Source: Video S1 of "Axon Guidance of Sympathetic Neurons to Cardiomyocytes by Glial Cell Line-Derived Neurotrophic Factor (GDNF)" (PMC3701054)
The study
The authors culture sympathetic neurons from the superior cervical ganglia and ventricular heart muscle cells, both from 1-day-old neonatal Wistar rats, close together but seeded separately, and test how added neurotrophic factors (GDNF or NGF) affect the neurons' axons and their contacts with the muscle cells.

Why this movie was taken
It shows the basic proximity co-culture over time. A glass ring first kept the two cell types apart (about 15 h) and was then removed, leaving a gap of about 1 mm. Heart muscle cells are on the left, sympathetic neurons on the right. NGF (50 ng/ml) was added to the medium; no GDNF is mentioned for this movie. Greyscale transmitted-light time-lapse, single panel, no fluorescent marker. The caption gives 0 to 50 hours of co-culture; the frame interval is not stated, and no clock or scale bar is visible in the first and last frames. The file has 285 frames, of which about 45 are distinct.

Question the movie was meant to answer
How do the neurons and their axons behave over time when heart muscle cells lie a short distance away, in the presence of NGF?

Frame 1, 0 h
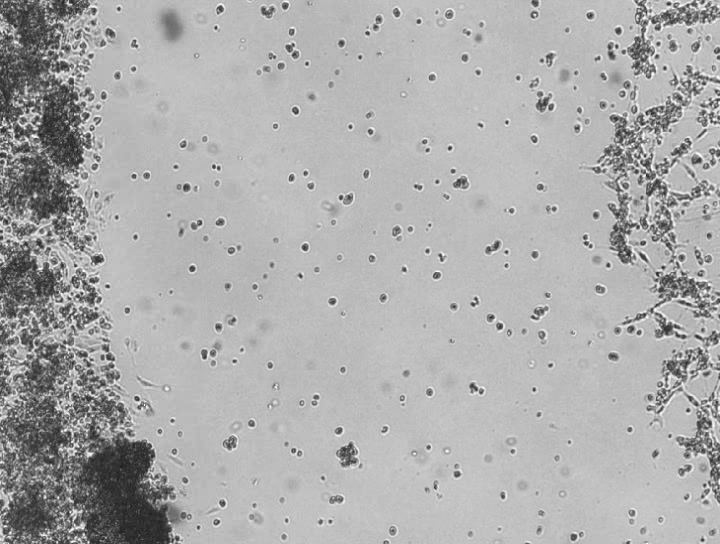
Sympathetic neurons from the superior cervical ganglion and ventricular muscle cells face each other across bare substrate, a dish version of how the heart gets its sympathetic nerve supply. In the animal, target tissues such as the heart secrete NGF. It binds TrkA on sympathetic axons, keeps the neurons alive, and drives growth cones to extend and branch; axons that reach muscle form release sites for noradrenaline, which speeds and strengthens the beat. Here NGF is also in the medium, so the neurons have trophic support everywhere, and any bias toward the muscle would have to come from cues the heart cells add, or simply from the open space ahead.

At 0 h the two populations are still separate. The heart cells form a dense, partly piled-up sheet with a few spindle-shaped cells at its margin, probably cardiac fibroblasts. The neurons have already gathered into clumps and cords during the 15 h behind the ring, linked by short processes and elongated cells that may be ganglionic glia or fibroblasts. Only a few short processes project beyond the neuronal front, and no axon visibly spans the gap. The round cells scattered there are mostly unspread, probably loose or dying cells freed from either side.

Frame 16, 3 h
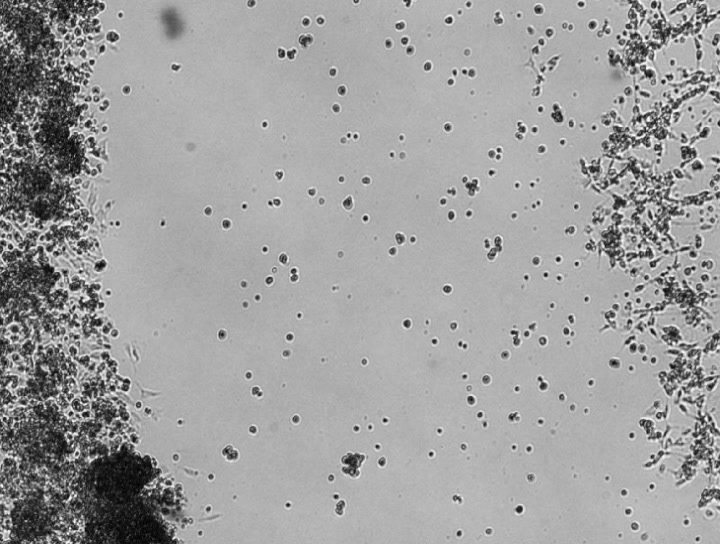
The neuronal side is reorganising locally before any long outgrowth. The clumps and cords have loosened, and cell bodies and short elongated cells now occupy much of the open mesh, with many short processes along the front. Probably neurons and ganglionic support cells are gaining adhesion and shifting along one another, while loose cells settle among them; one step of about 3 h cannot separate these. The front has barely advanced, and no axon visibly spans the gap.

Just ahead of the neurons, a small group of cells has flattened and put out branched processes. So some of the gap's loose cells are alive and can attach, a qualification to my earlier suggestion. Most others remain round, many have changed position, and the out-of-focus ones are mostly gone, consistent with settling or drifting away.

The heart sheet keeps its margin, and its spindle cells change shape only slightly. NGF in the medium could support this neuronal activity, but nothing yet shows a bias toward muscle.

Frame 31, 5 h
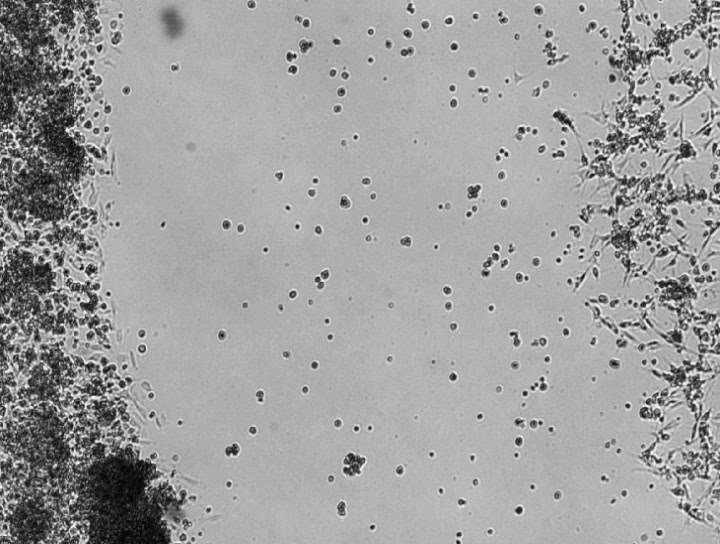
The sympathetic neurons have begun to extend processes in earnest, while cell bodies draw together again. Fine, straight processes now fan out from several clumps along the front. They are probably early axons, although processes from ganglionic glia or fibroblasts look similar without a marker. They reach less than about a tenth of the way across and also point sideways and back among the clumps, as expected when NGF is available all around. This does not yet show attraction to muscle.

The cell bodies form tighter clumps, with spindle-shaped cells and thin processes spanning the spaces between them. Cell-cell adhesion and tension along these links could produce this, making the loosening at 3 h look transient. Just ahead of the front, a previously separate cluster has elongated and is now tethered to the neurons by a thin process; which side extended it is unclear.

The small branched group in the gap has rearranged, leaving one spread cell nearby. The heart sheet holds its margin, with spindle cells lying along it.

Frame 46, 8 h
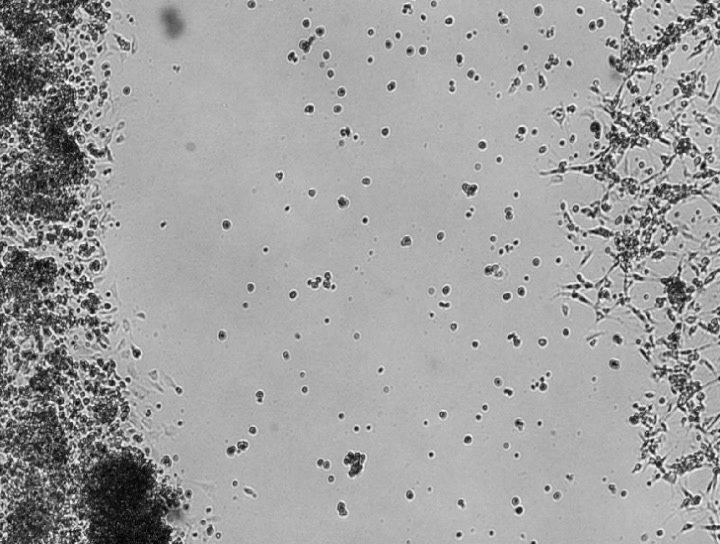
The neuronal network is pushing out short leading strands while tension pulls it into a more open mesh. Just below where the tethered cluster sat, a strand now projects beyond the front with fine processes at its tip, and a second group has fanned out lower down. Both point toward the heart but cross only a small part of the gap. Cell bodies and spindle-shaped cells line them, so glia or fibroblasts may be migrating with early axons, or even leading them. The open space ahead explains this direction as well as a muscle cue would.

Behind the front, straighter cords join compact clumps around clearer spaces, supporting the adhesion-and-tension reading. The tethered cluster has lost its stretched form; a dark rounded clump nearer the front may be the same cells, pulled in.

The heart margin is no longer static: flattened and spindle cells, probably fibroblasts, are spreading a short way into the gap, while the dense sheet stays put.

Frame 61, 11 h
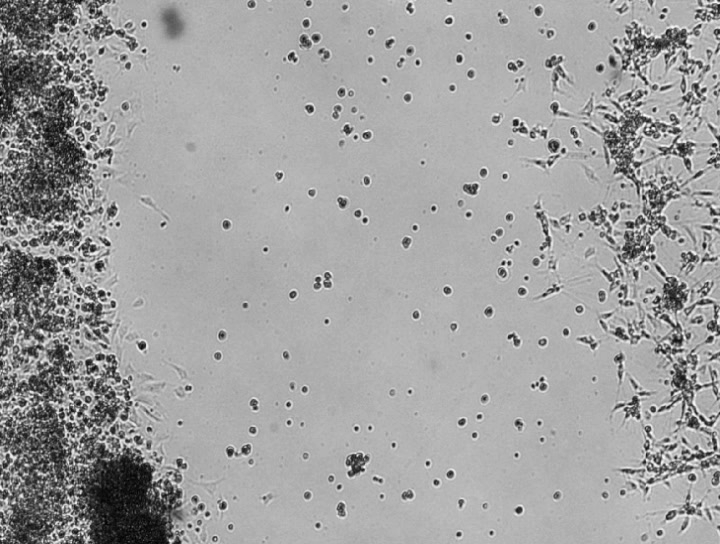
Leading cells are separating from the neuronal front while the cell bodies behind them condense. The two strands seen at 8 h have broken up: small groups of elongated cells now lie ahead of the clumps, with flattened cells in the space between. Their tips have advanced only slightly, so most of the separation comes from cells leaving the strands and clumps drawing back. This favours migrating glia or fibroblasts as the leaders. From the lower group, fine straight processes run back toward the neurons; they could be axons following these cells or the cells' own trailing processes.

Behind, cell bodies have packed into denser clumps joined by cords, probably through adhesion and tension. Star-shaped groups lower down send processes in several directions, so a muscle-directed bias is still not evident.

A dark rounded clump now sits farther out, so my idea that the tethered cluster was pulled in is doubtful.

At the heart margin, more thin, flattened cells have spread, and one spindle cell, probably a fibroblast, lies out in the gap. No axon visibly reaches the muscle.

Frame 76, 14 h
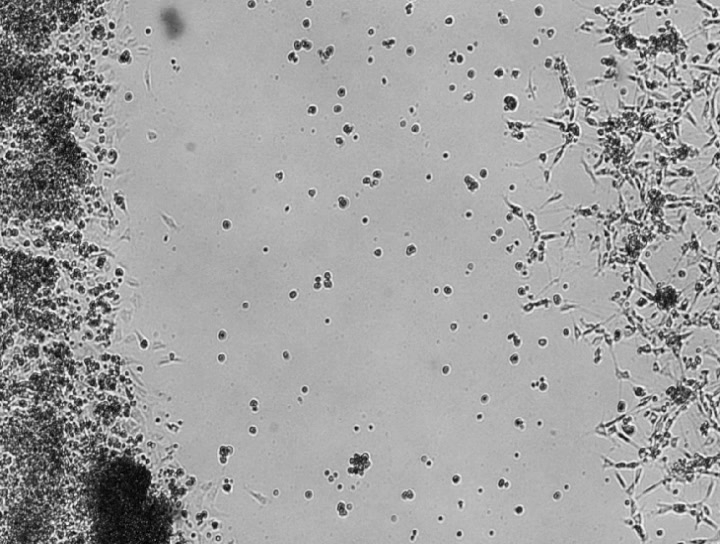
The neuronal side is advancing as connected chains of cells, and the detached outposts are being knitted back to the front. Ahead of the upper clumps, scattered cells have joined into a branched strand that sends processes sideways, backward and into the gap; one fine process leads past its cell bodies, perhaps an axon. The middle outpost has moved a little farther out and lengthened, while the group below it has become compact and lost its clear fan of straight processes. Such quick remodelling suits migrating glia or fibroblasts pulling on one another, with axons possibly running along them.

Condensation is not uniform, which qualifies my 11 h account: the large upper clump has loosened as elongated cells fill its surroundings, while a lower clump has tightened. Along the lower front, new pointed processes now reach slightly into the gap.

At the heart margin, spindle cells, probably fibroblasts, change shape and position with little net advance. Most of the gap remains uncrossed, and no muscle-directed bias is evident.

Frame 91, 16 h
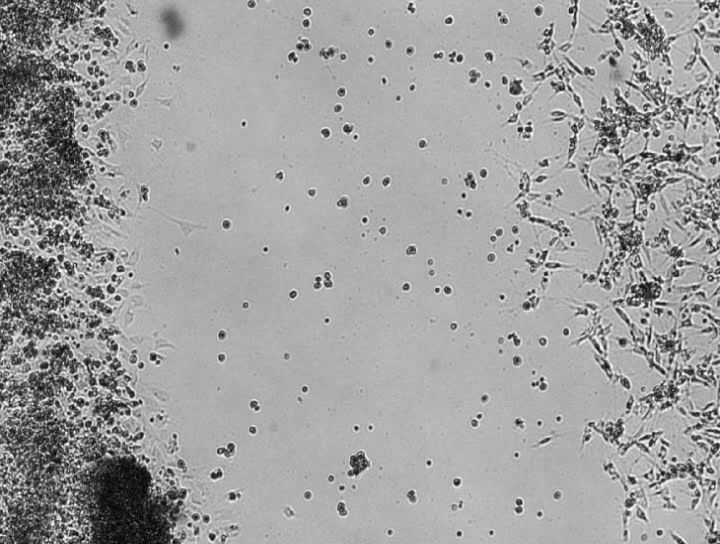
The leading chains are linking into a looser border of cells ahead of the neuronal clumps, and fine processes are now probing past it. The middle outpost has rearranged into a longer chain, and at its tip several very thin processes fan into the gap beyond any cell body. These are the best axon candidates so far, perhaps with growth cones exploring, although thin glial processes remain possible. The fan lies almost where the single fine process from the upper strand ended at 14 h and reaches slightly farther, so it may be that process, now branched, with cells rearranged around its base, rather than new growth.

Behind them, more elongated cells fill the mesh, and the tight lower clump has loosened a little, so clumping is reversible. One spindle cell lies free ahead of the lower front, again suggesting that non-neuronal cells can migrate alone.

On the heart side, a cell, probably the spindle-shaped fibroblast seen in the gap earlier, has flattened into a triangular form with long processes, one running back toward the margin. Flat cells there are also more evident. The two sides remain far apart.

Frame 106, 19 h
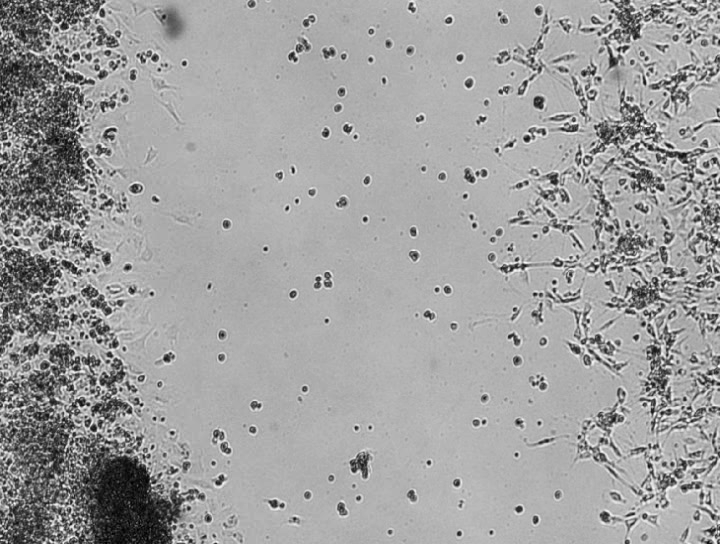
The neuronal side is shifting from a mesh into outward-pointing strands, the first time many processes share one direction. The sideways chain in the middle outpost has broken up, and its cells now lie in rows roughly perpendicular to the front. The clearest is a taut, straight strand from a compact clump to a small group of cells in the gap, probably bundled axons or a glial process under tension. Slightly above, small cells sit about where the thin fan ended at 16 h, perhaps having followed it. Lower down, a faint wavy process now leads beyond nearby cell bodies, another axon candidate.

Shared alignment could reflect a muscle-derived cue, but open space and cells following parallel processes explain it equally well. The lone spindle cell now has long processes at both ends, one toward the front.

On the heart side, spindle cells, probably fibroblasts, extend farther from the upper margin, while the triangular cell has lost its long processes. Most of the gap remains uncrossed.

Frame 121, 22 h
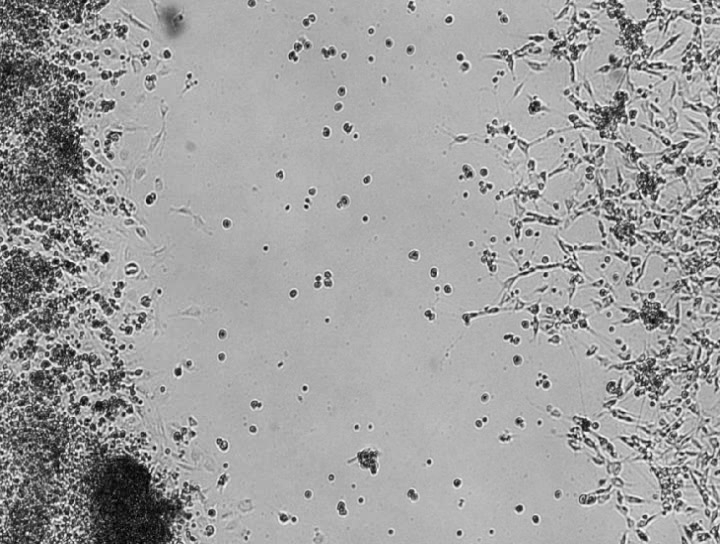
The neuronal side is making its clearest advance so far, with chains of cells moving behind very fine exploratory processes. From the middle outpost, a branched chain now reaches roughly a tenth of the gap farther than before, ending near where the faint wavy process lay at 19 h; cells may have followed it. Beyond the last cell body, a thin, beaded process angles obliquely into bare substrate. It is a good axon candidate, since sympathetic axons can be beaded, although a retracting glial process could look similar.

Higher up, a spindle cell leads with fine processes at both ends, and a chain behind it joins a clump by a taut strand, probably bundled processes bearing tension. Another long, straight process runs along the front to the lower group, so growth is not solely muscle-directed.

Clumps have become more compact amid numerous elongated cells, probably glia or fibroblasts. The lower lone spindle cell is no longer recognisable. Near the heart, fibroblast-like cells have spread and changed shape, but the two sides remain far apart.

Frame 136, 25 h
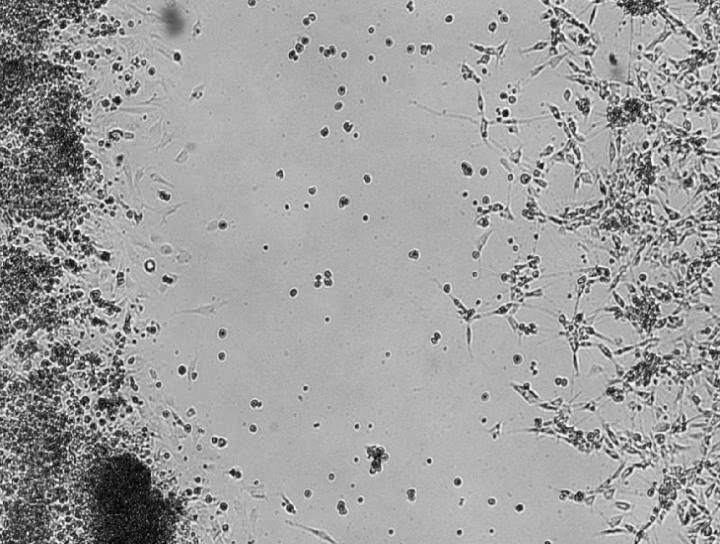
The neurons now have two strong axon candidates, both bare of cell bodies and both reaching toward the heart. From the upper outpost, a long, fine process with a small fork near its end runs well past the last cell bodies. Its tip lies only about a twentieth of the gap beyond the fine processes seen there at 22 h. It lines up with a straight process leading back toward the clumps, while spindle cells lie across it, so here a process leads and cells probably use it as a track. A long glial process remains possible.

The middle outpost has become star-shaped with little forward gain, but the beaded process it sent out at 22 h has probably grown on. A very faint, curved thread now begins where that one ended and continues obliquely toward the heart to a thicker, darker tip, perhaps a growth cone. With the gap taken as 1 mm, the tip has moved roughly 65 µm, or about 25 µm per hour. The part nearer the outpost can no longer be traced.

Behind it, straight fine processes radiate from several clusters in many directions, so heart-directed processes alone do not establish attraction.

On the heart side, flattened, fibroblast-like cells have spread further, and a long spindle cell now lies in the lower gap. The two sides remain unconnected.

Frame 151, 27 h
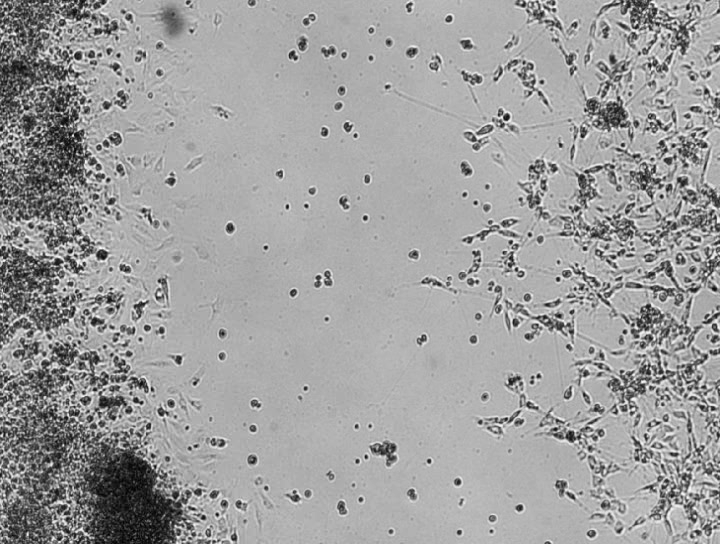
Both leading processes have lengthened while the cells behind them rearrange, and the fainter lower one is now farther across. The thread that grew from the middle outpost's beaded process at 22 h runs straight through bare substrate, with no cell along its visible outer length, to a small spread, irregular tip that resembles a growth cone. It has advanced roughly another 95 µm since 25 h, about 35 µm per hour if the gap is 1 mm, and lies slightly past halfway. Steady advance and a bare shaft make it the best axon candidate so far. Its oblique course gives no clear sign of steering to the muscle.

The upper candidate's tip is about a twentieth of the gap closer to the heart, and its forked end has become a small, dark, rounded tip, perhaps a compact growth cone, though a loose cell stuck there could look similar. The shaft is straighter, as expected under tension. The spindle cells that lay across it have regrouped around its base without advancing along it, which weakens my idea that they use it as a track.

The middle outpost has lost its star shape, and a short chain of cells now leads there with a fine process toward the heart. Lower down, a chain has pushed forward, while clumps elsewhere tighten or break up.

Near the heart, fibroblast-like cells keep changing shape; the lower spindle cell is no longer recognisable. No contact is visible.

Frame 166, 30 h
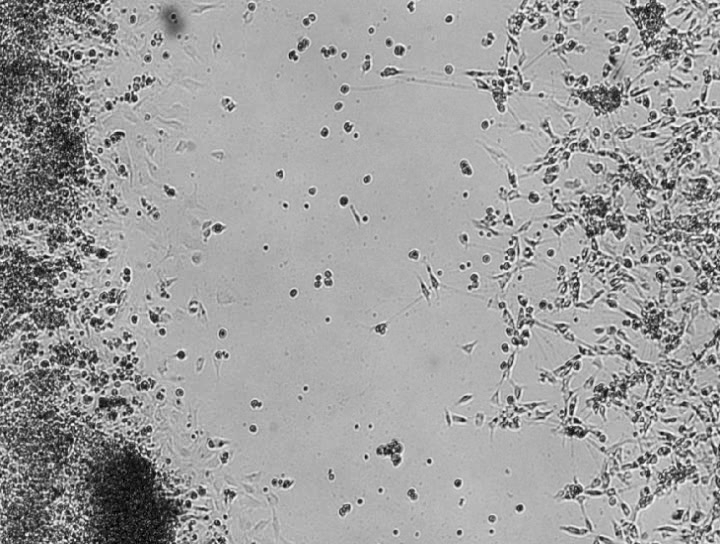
The upper leading process has doubled into two nearly parallel ones and now reaches about halfway across. From the upper outpost, whose cells have shifted and regrouped around the base, one process ends at a spindle cell close to the earlier dark tip. That tip may therefore have been a small migrating cell, so I put too much weight on an axon there at 27 h. The other runs about a tenth of the gap farther and ends at or near a loose round cell that was already there. It is the better axon candidate, perhaps growing along or beside the first.

The bare thread in the lower gap has dimmed to a short curved trace, slightly ahead of its 27 h tip. It may have thinned, lifted or begun to withdraw. The middle outpost above it has pulled away as two spindle cells, tethered forward to a small dark cell and back to the front by thin processes. Lower down, several short cells lie free ahead of the front, which fits glial or fibroblast migration.

In mid-gap, a paired round cell has become single beside a new spindle cell, so one partner probably spread. Fibroblast-like cells continue spreading near the heart, but no process visibly reaches the muscle.

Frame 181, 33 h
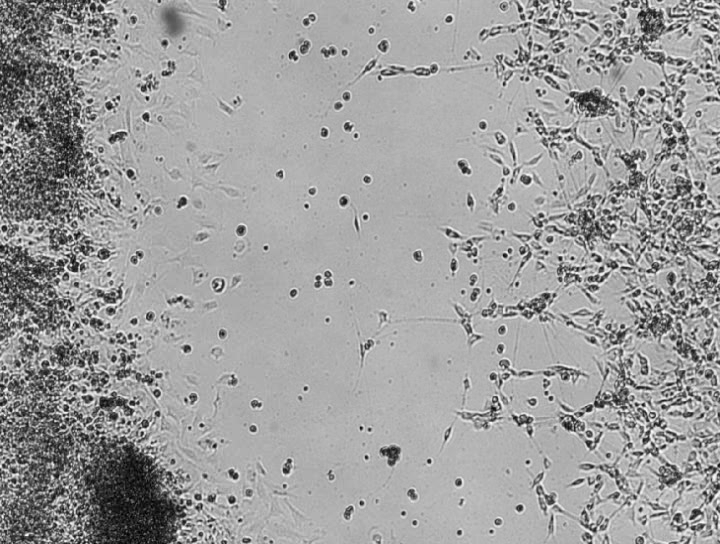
Cell bodies have now moved out along the longest leading processes, while the maximum reach toward the heart has hardly changed. In the upper outpost, the two long processes have given way to a row of elongated cells, tied back to the front by one straight process. The leading spindle cell points a fine process toward the round cell where the longer axon candidate ended. Cells probably migrated along that path, reviving the track idea I discounted at 27 h; whether the axon persists beneath them is unclear.

Between the upper and middle outposts, a straight, bare process now lies about a tenth of the gap ahead of the nearest spindle cell, another axon candidate. The middle outpost has also moved forward, trailing a taut process to a new group at the front. Its foremost cell extends processes mainly parallel to the front, suggesting exploration rather than directed attraction. A compact clump in the lower gap now has a faint process, so some loose cells there are probably alive.

Behind them, one large clump has loosened while another has compacted. Near the heart, a formerly rounded pair is replaced by an elongated cell, probably after spreading. No neuronal process visibly reaches the muscle.

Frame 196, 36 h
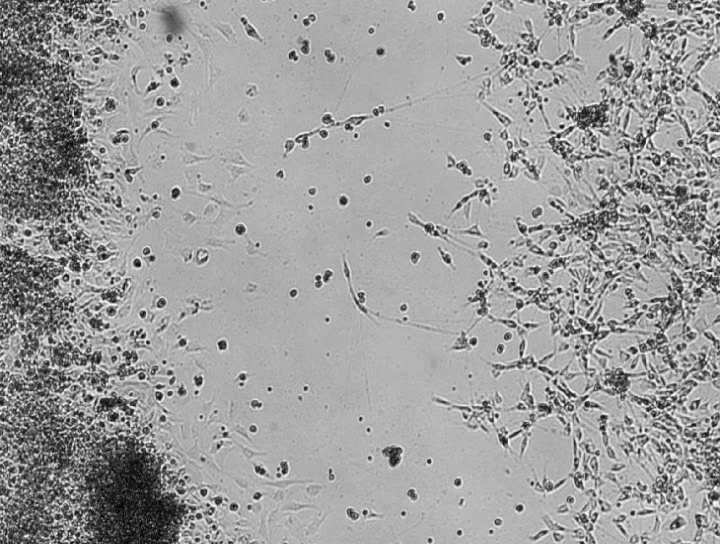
The neuronal side makes a large advance as the upper chain travels out while staying tied to its origin. Its leading end is now about three-fifths of the way across the original gap, more than a tenth of the gap beyond the earlier fine tip, and slants toward the heart. Behind its cells, long straight strands run back to the front, probably axon bundles or glial processes lengthened under tension. Cells and processes seem to advance together, supporting the track idea, though which leads is unresolved. Loose round cells formerly near its path may have been swept into the chain.

The middle outpost instead has turned largely parallel to the front, with a very fine process trailing alongside it, so heart-directed growth is not uniform. Between these two, another tethered chain has edged forward into the space where a bare process lay at 33 h, so cells probably followed a process there.

Behind, a compact cord has dispersed into a mesh of elongated cells. Fibroblast-like cells near the heart now lie within about a tenth of the gap of the upper tip, so first contact may be with them rather than with muscle.

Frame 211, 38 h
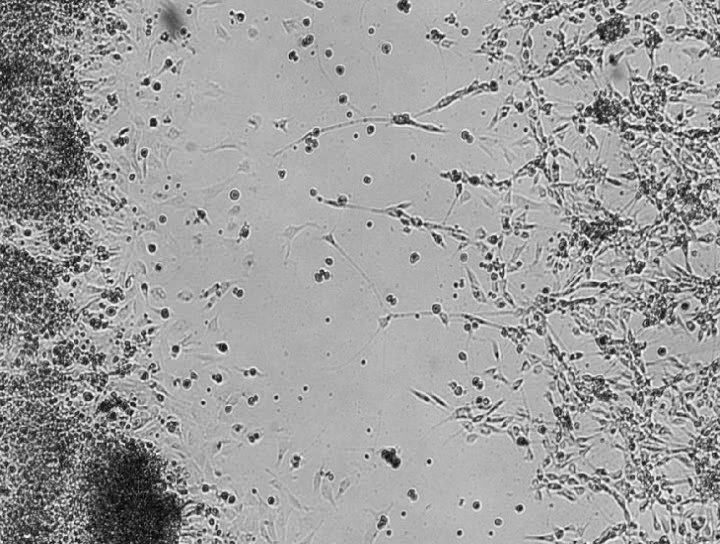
The neuronal side is now pushing several tethered chains across the gap, and a second one has nearly caught up with the first. The chain just below the upper one has lengthened by about a fifth of the gap, its thin leading strand reaching two round cells that already lay there. A process that outruns its cell bodies fits an axon bundle, though a glial extension is possible.

The upper chain's reach has barely changed, at about two-thirds of the original gap. Its tip is now a fine process ahead of a largely bare shaft, while elongated cells pack the strand's base, probably migrating out along it.

The middle outpost has remodelled again: a triangular cell sends one long process to a small pointed cell nearer the heart. A second, fainter process, bare of cells, curves obliquely toward the heart and ends about as far across; it is an axon candidate. The outpost's alignment along the front at 36 h was therefore transient. The pointed cell lies beside a pale, flattened, fibroblast-like cell of uncertain origin, and flat heart-side cells approach the upper tip. Contact with these cells is possible, but none with muscle is visible.

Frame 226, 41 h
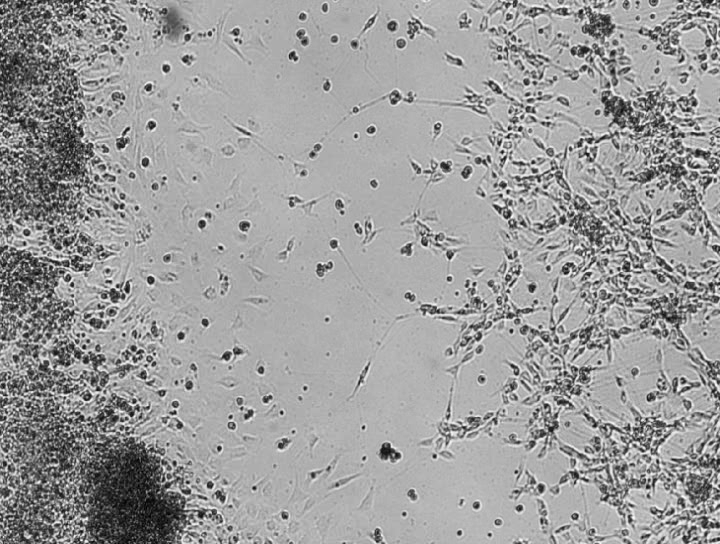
The neuronal side is now losing leading chains it had just extended, while a bare process beside them probably keeps growing. The second chain has collapsed: its strand is gone and most of its cells lie in a branched cluster nearer the front, which suits lost adhesion and recoil under tension. My axon-bundle reading there is therefore weaker. The upper chain survives as a thin, beaded thread, its cells mostly cleared from the shaft and its reach slightly shorter; thinning could mean stretched axons, retraction or early degeneration.

In the middle outpost, the triangular cell is replaced by a spindle cell close to where its faint oblique process ran, probably the same cell having moved along it. Ahead of this cell, a very faint, straight thread points to the heart and ends at a small dark body roughly 65 µm beyond the process tip of 38 h. It is probably the same process extended, but a dim stretch separates it from the spindle cell. The outpost's other heart-pointing process has thinned and now ends at a round cell, perhaps the pointed cell rounded up.

A spindle cell from the heart side, probably a fibroblast, extends a fine process to a small cell close to the upper thread's end. The two sides nearly meet here, but contact is unresolved and the muscle remains distant.

